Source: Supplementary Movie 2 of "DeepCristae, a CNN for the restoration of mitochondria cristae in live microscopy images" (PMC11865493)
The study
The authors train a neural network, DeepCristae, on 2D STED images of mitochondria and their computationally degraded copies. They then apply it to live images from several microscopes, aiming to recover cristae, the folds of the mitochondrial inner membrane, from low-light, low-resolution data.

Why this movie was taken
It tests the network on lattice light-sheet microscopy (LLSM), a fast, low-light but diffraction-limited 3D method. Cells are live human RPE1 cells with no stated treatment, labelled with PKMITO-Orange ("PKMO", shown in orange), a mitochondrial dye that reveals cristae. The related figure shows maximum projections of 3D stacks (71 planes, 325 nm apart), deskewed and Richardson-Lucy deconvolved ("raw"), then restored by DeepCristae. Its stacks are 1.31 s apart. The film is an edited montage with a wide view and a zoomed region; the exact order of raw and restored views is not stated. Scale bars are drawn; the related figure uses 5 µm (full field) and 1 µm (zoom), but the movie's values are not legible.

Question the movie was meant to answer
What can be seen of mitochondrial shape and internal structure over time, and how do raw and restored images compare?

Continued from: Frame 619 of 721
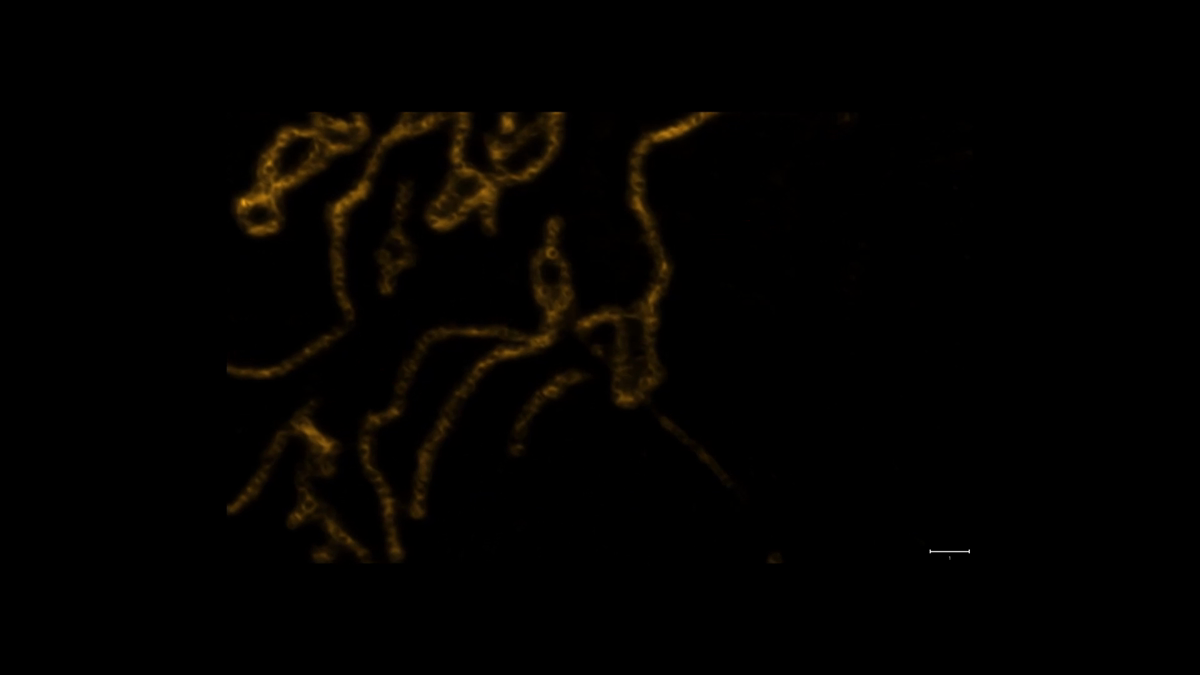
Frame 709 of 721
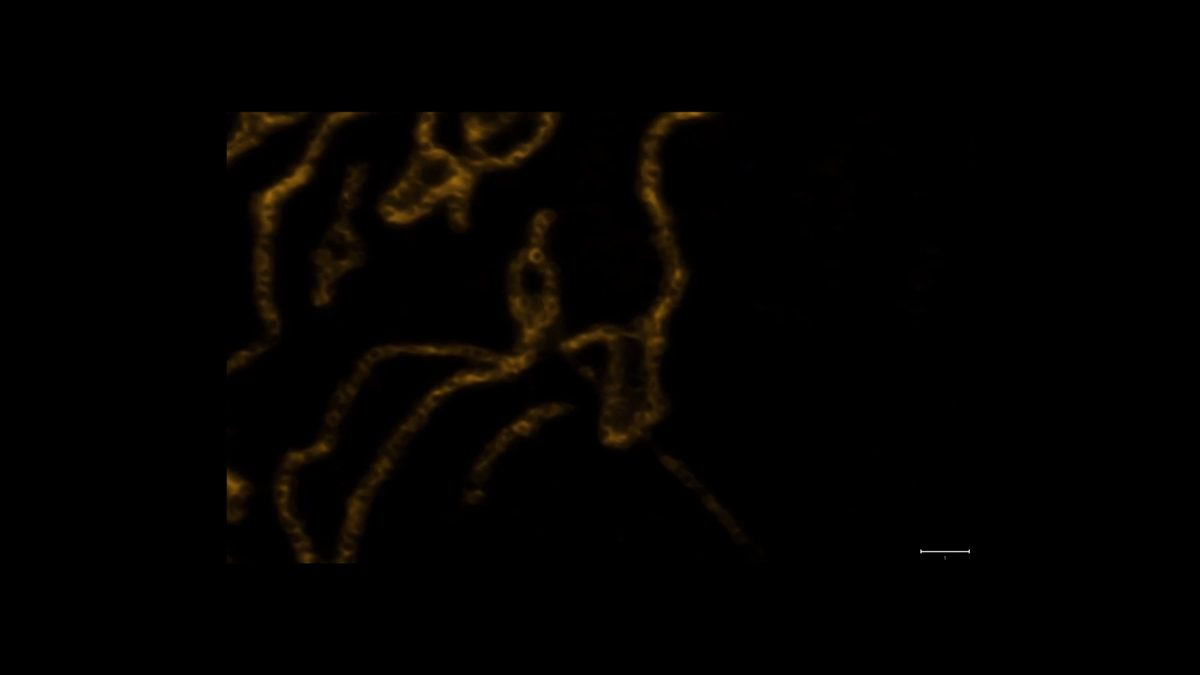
The mitochondria show no remodelling here, and this stillness isn't physiological. The detached piece with the ring-like swelling, the loop-ended mitochondrion and the U-shaped fused tubule all enlarge in step with the scale bar as the view turns slightly, and even fine PKMO grains keep their pattern, so playback is holding one time point. How long the new connections last can't be read from it.

The held moment does show inner-membrane organisation after rewiring. PKMO forms ladder-like bands across several tubules and along the broad looped mitochondrion near the mesh, compatible with cristae or groups of them, though restoration may shape the pattern. The thin process beyond the fused tubule is dim and nearly detached, with no lengthening once the zoom is allowed for. It may hold little inner membrane; in other cells, KIF5B draws out such thin tubules, and some carry mtDNA nucleoids [PMC7478960].

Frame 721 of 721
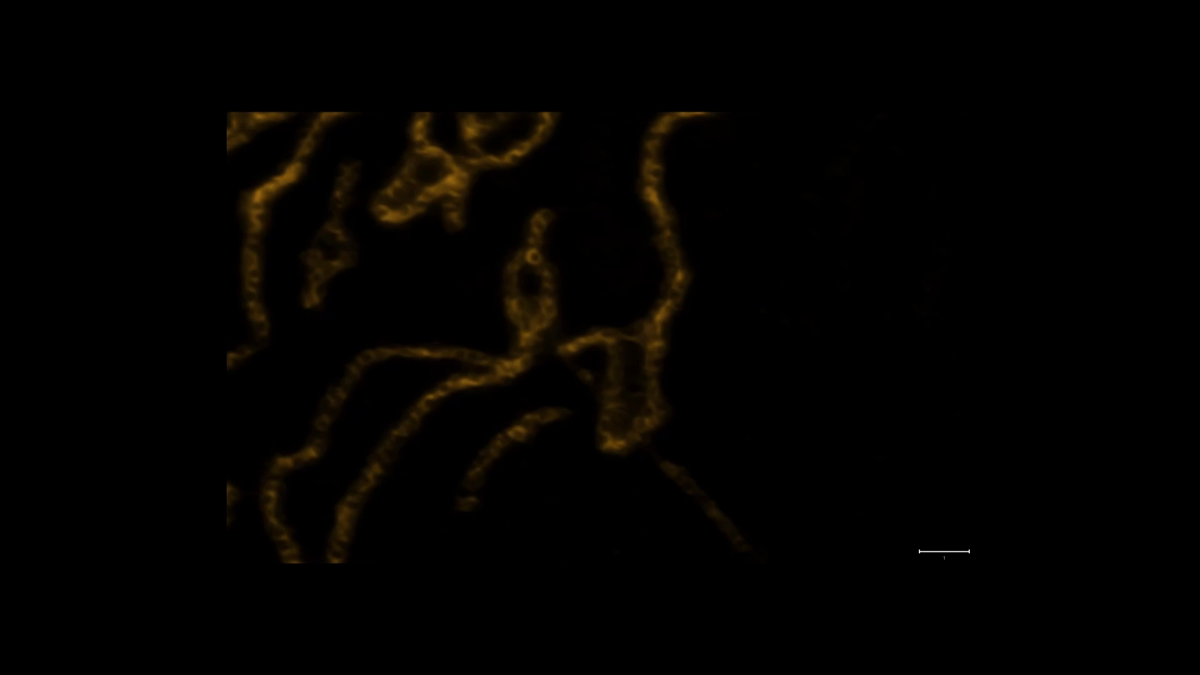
The mitochondria don't visibly change: all tubules keep their contours and free ends while spreading apart in step with the growing scale bar, so this is most likely still one held time point. The detached piece and the U-shaped fused tubule therefore tell us nothing about how long the fission and fusion products last.

One detail is clearer. The loop-ended mitochondrion carries a small PKMO ring with a dark centre at the neck of its loop, about 0.3 µm across if the bar reads 1 µm. It could be a tubule turning in depth and seen end-on, or inner membrane curved around matrix. A hollow this small is near the limit of lattice light-sheet resolution, so the restoration may have shaped it. The transverse bands likewise remain candidate cristae. The outer-shape remodelling is the better-supported result, since individual cristae were never followed through it.

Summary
The RPE1 cell keeps a tubular mitochondrial network bundled along the nucleus, with looser tubules toward the periphery. PKMO labels the inner membrane, which carries cristae and respiratory machinery. From frame 1 to about 481 the movie holds a single time point while the view turns, tips and zooms; nothing flexes, and the stillness says nothing about physiology. At about frame 303 the view switches in one step from smooth raw to granular restored signal.

Real time runs from about frame 481 to 603. Tubules bend, extend and retract. A forked piece separates from the flank mesh, and the loop-ended mitochondrion exchanges partners. A long tubule meets the side of a straightened hook, whose tip remains as a spur and then disappears, leaving one tubule. A piece with a ring-like swelling detaches. Drp1-driven fission and mitofusin/OPA1-driven fusion probably produce these changes, with cytoskeletal forces bringing tips together. The network is rewired without general fragmentation. From about frame 603 to 721 the movie is held again. The live stretch has roughly 100 steps; if each is one stack at the related figure's 1.31 s, it lasts about two minutes, but the edited playback doesn't confirm this.

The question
The movie answers it partly. Outer shape is clear: frames 481 to 603 show bending, apparent fission and fusion, and partner exchange, although overlap in depth and missing content-mixing evidence leave some joins uncertain. For internal structure, raw and restored views of the same moment (frames 299 and 305) share their tubule layout. Raw tubules are smooth; restored ones are granular, and closer views (439, 513, 721) show transverse bands, about 250 nm apart where measured, compatible with groups of cristae. Restoration raises the dimmest signal about 1.7-fold but hardly changes the brightest, and it leaves two narrow dips on an isolated tubule unfilled. Nothing here verifies the bands independently, and I could not follow individual cristae through remodelling, so their dynamics remain unanswered.

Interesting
1. Joining and cutting happen close together on the loop-ended mitochondrion: its tail joins the lower mesh (frame 521), and the bridge beside that junction parts (587 to 589). Fusion and fission may share a site; in other cells both machineries gather at ER contact nodes [PMC9725753]. I am moderately sure of the rewiring, but unsure of coupling. Test: image ER, Drp1 and Mfn2 together, with photoactivated matrix GFP to show content mixing.

2. A thin, dim process repeatedly extends and retracts from the broad oval mitochondrion (first seen near frame 497, about 3 µm long by 599). It could be a KIF5B-drawn tubule [PMC7478960] with little inner membrane. I am fairly sure of its behaviour, but unsure of its cause. Test: co-label outer membrane, matrix and microtubules, then deplete KIF5B.

3. Small ring-like PKMO profiles occur in the detached piece and at the loop's neck (by frame 601; both persist in the held view to 721). They could be curved inner membrane around matrix, local swelling, or tubules turning in depth. My confidence is low because restoration may shape them. Test: inspect unprojected raw stacks, then use live STED or correlative electron tomography.

